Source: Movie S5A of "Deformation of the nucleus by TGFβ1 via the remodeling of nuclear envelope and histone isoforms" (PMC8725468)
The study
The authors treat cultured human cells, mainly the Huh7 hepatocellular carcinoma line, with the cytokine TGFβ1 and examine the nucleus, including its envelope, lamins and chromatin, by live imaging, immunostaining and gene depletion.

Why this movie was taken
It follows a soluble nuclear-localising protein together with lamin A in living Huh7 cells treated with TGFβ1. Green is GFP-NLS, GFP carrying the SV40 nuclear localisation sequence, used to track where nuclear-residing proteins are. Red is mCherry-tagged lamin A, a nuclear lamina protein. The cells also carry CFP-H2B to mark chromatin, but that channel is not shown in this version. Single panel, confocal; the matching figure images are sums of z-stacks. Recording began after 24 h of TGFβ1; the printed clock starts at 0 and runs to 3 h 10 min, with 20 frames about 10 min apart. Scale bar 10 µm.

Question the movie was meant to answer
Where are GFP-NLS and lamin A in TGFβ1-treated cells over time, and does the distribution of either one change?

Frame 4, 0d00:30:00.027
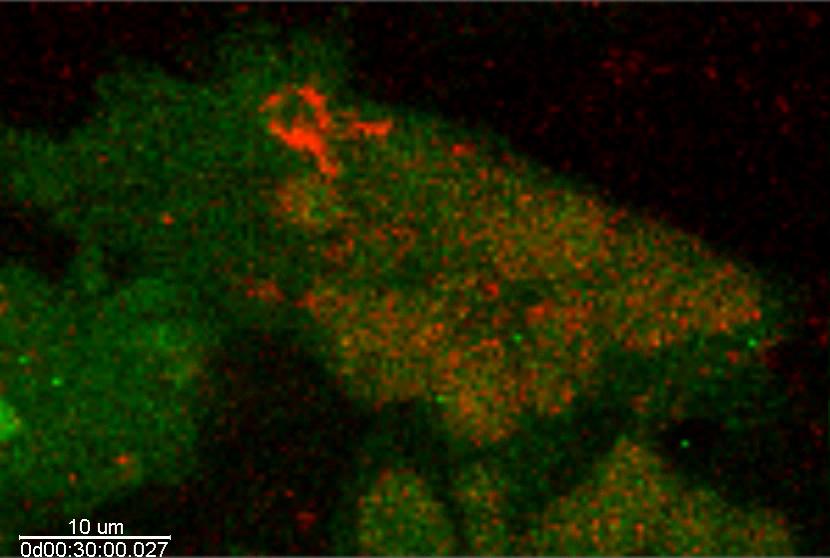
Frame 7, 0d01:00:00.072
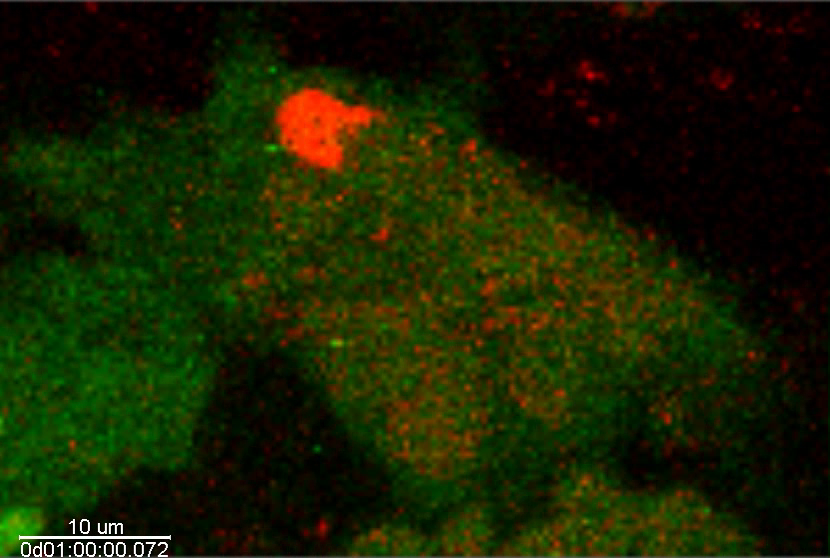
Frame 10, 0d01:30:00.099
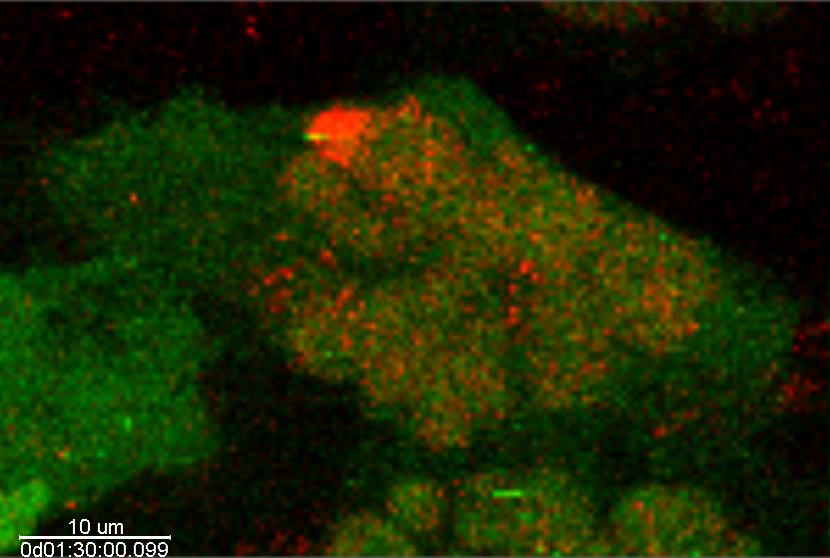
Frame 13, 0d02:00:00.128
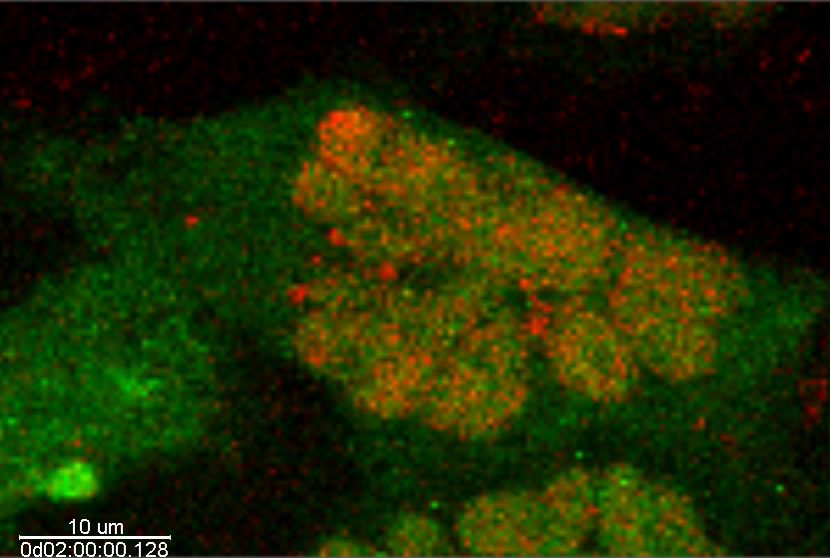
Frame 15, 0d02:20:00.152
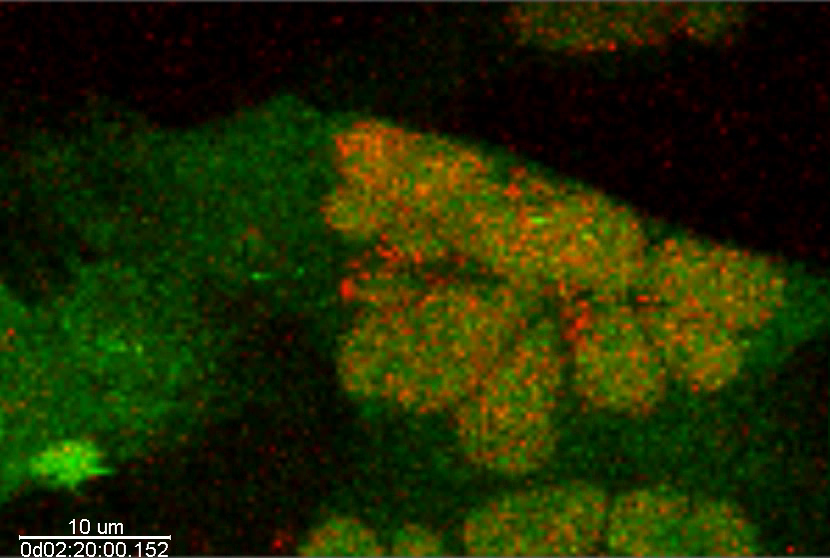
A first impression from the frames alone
Lamin A builds a reversible patch at the rupture site: ring, bowl, solid mass, wedge, then part of a refilled lobe. The frames show lamin A appearing within one 10 min interval as an intense open ring with strands. It fills to a mass about 5 µm across by 60-70 min, shrinks to a wedge, loosens to a grainy cap, and becomes a rounded lobe that contains GFP-NLS and loses most of its excess by about 150 min. A-type lamin accumulation at ruptures is known, and BAF can drive it. Less expected is that such a large patch is resorbed over about 1.5 h while a normal-looking lobe is rebuilt in its place. I infer a temporary repair scaffold rather than a permanent scar or waste aggregate.

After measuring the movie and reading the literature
Lamin A cluster at nuclear ruptures is temporary
When the nucleus of a TGFβ1-treated liver cancer cell leaks, lamin A gathers within ten minutes in a bright patch on one lobe and disperses over the next hours as the nucleus refills, which the source paper already describes and plots.

What cannot be settled comes first. No movie here perturbs the patch alone, so cause and repair function are untested. A test of order also went against my first wording: the patch does not wait for the nucleus to refill.

The observation holds. The central nucleus shows no lamin A cluster for three frames. At 30 min, as GFP-NLS nuclear/cytoplasmic contrast falls from 2.4 to 1.4, a bright ring with strands appears on the upper lobe. It fills to about 22 µm², 5.3 µm across, and reaches 5.5 times the rest of the nucleus. About 90% of its excess is gone by 150 min. Saturation hides the true peak, and a small residue remains. Bleaching is not the cause, because lamin A elsewhere in the nucleus rises.

One detail needs correcting: chromatin lies under the patch in every frame. The lobe was not built anew; its chromatin stayed and regained ordinary lamin A and soluble contents.

The behaviour repeats in 2 of 2 other independent lamin A movies. One nucleus in S3 goes through two full cycles. In S4A a ring shrinks to a clump and fades, and a second compact cluster also goes. All 5 clusters followed (main 1, S3 2, S4A 2) lost most of their signal; one in a neighbouring nucleus was still bright near the end. A ring was clear in 2 of the 5.

In 3 of 3 measured events, in two cells, patch loss and refilling overlap, but the patch loses a quarter of its peak 2 to 14 frames before the ratio regains a quarter of its drop. Import lags resealing, so this does not date resealing.

The best reading is that mobile lamin A binds exposed chromatin and later disperses. BAF-dependent recruitment with later decline is known for laser ruptures; BAF was not imaged here. Scaffold and passive marker are about equally likely. The single LMNA-knockout cell stays leaky, but it lacks all A-type lamins. Degradation with replacement is not excluded; a permanent scar is unlikely.

None of the main event is new. The paper states that clusters appear within 10 min and redistribute as GFP-NLS returns. Fig. 3F-G shows and plots this cell, and Fig. 3D plots S3. The supplementary images could not be opened. What remains, ring shape in two clusters and order in three events, is slight. The finding is real but already in the source paper.

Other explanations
1. By-product of exposed chromatin, with no role in repair: about as likely as a scaffold (40-50% each). For: PMC8909658 notes that stabilisation of these proteins at the site takes longer than functional repair. Against: the one knockout cell does not refill. Patch loss leading N/C recovery in 3 of 3 events fits either.

2. Permanent scar or waste aggregate: disfavoured (<5%) for the 5 clusters followed (main 1, S3 2, S4A 2). The main patch keeps a residual ratio of about 1.8, and one neighbour cluster in S4A was still bright at frame 45.

3. Patch degraded while other lamin A refills the nucleus: about 15%; needs photoconversion. Falling cytoplasmic signal in S3 favours re-import.

4. Projection thickness or fold: <5%; lamin A is 5.5-fold up while H2B is 1.2-fold up.

5. Saturation, bleaching or focus: excluded as the cause, though they limit absolute numbers.

6. Overexpressed tag exaggerates the patch: untested live. Endogenous lamin A-positive, lamin B-negative regions exist in fixed cells (Fig. 3B).

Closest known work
PMC8725468 (source; passages and figures opened): same event, cell and time course. Left over: the ring-to-solid shape sequence and the order measurement.

PMC8909658 (opened in passages), nearest outside paper: mobile nucleoplasmic GFP-lamin A reaches laser ruptures through BAF, peaks at about 10 min at almost 2-fold, then declines. Differs: small laser ruptures, minutes rather than hours.

PMC9617480 (opened in passages): nucleoplasmic lamin C accumulates rapidly with BAF; lamin A modestly. Differs: laser or compression, mouse fibroblasts.

PMC9458464 and PMC11645434 (abstracts only): BAF-dependent lamin A/C accumulation; lamin A slower and weaker than lamin C.

PMC4833568 (Denais 2016): could not be opened.

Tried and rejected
The claim that the patch disperses after barrier recovery was tested and withdrawn. A first S3 mask took bright lobes for clusters; replaced by a nucleus-relative threshold. S4A segmentation jumped between objects in frames 23-27, and automatic S4A tracks fragmented (20 tracks of 3 or more frames), so cluster lifetimes there are read by eye with a check. Bleaching, thickness and permanent scar rejected. Mock movie S1 has no lamin label and was not opened; the five-movie limit was used.

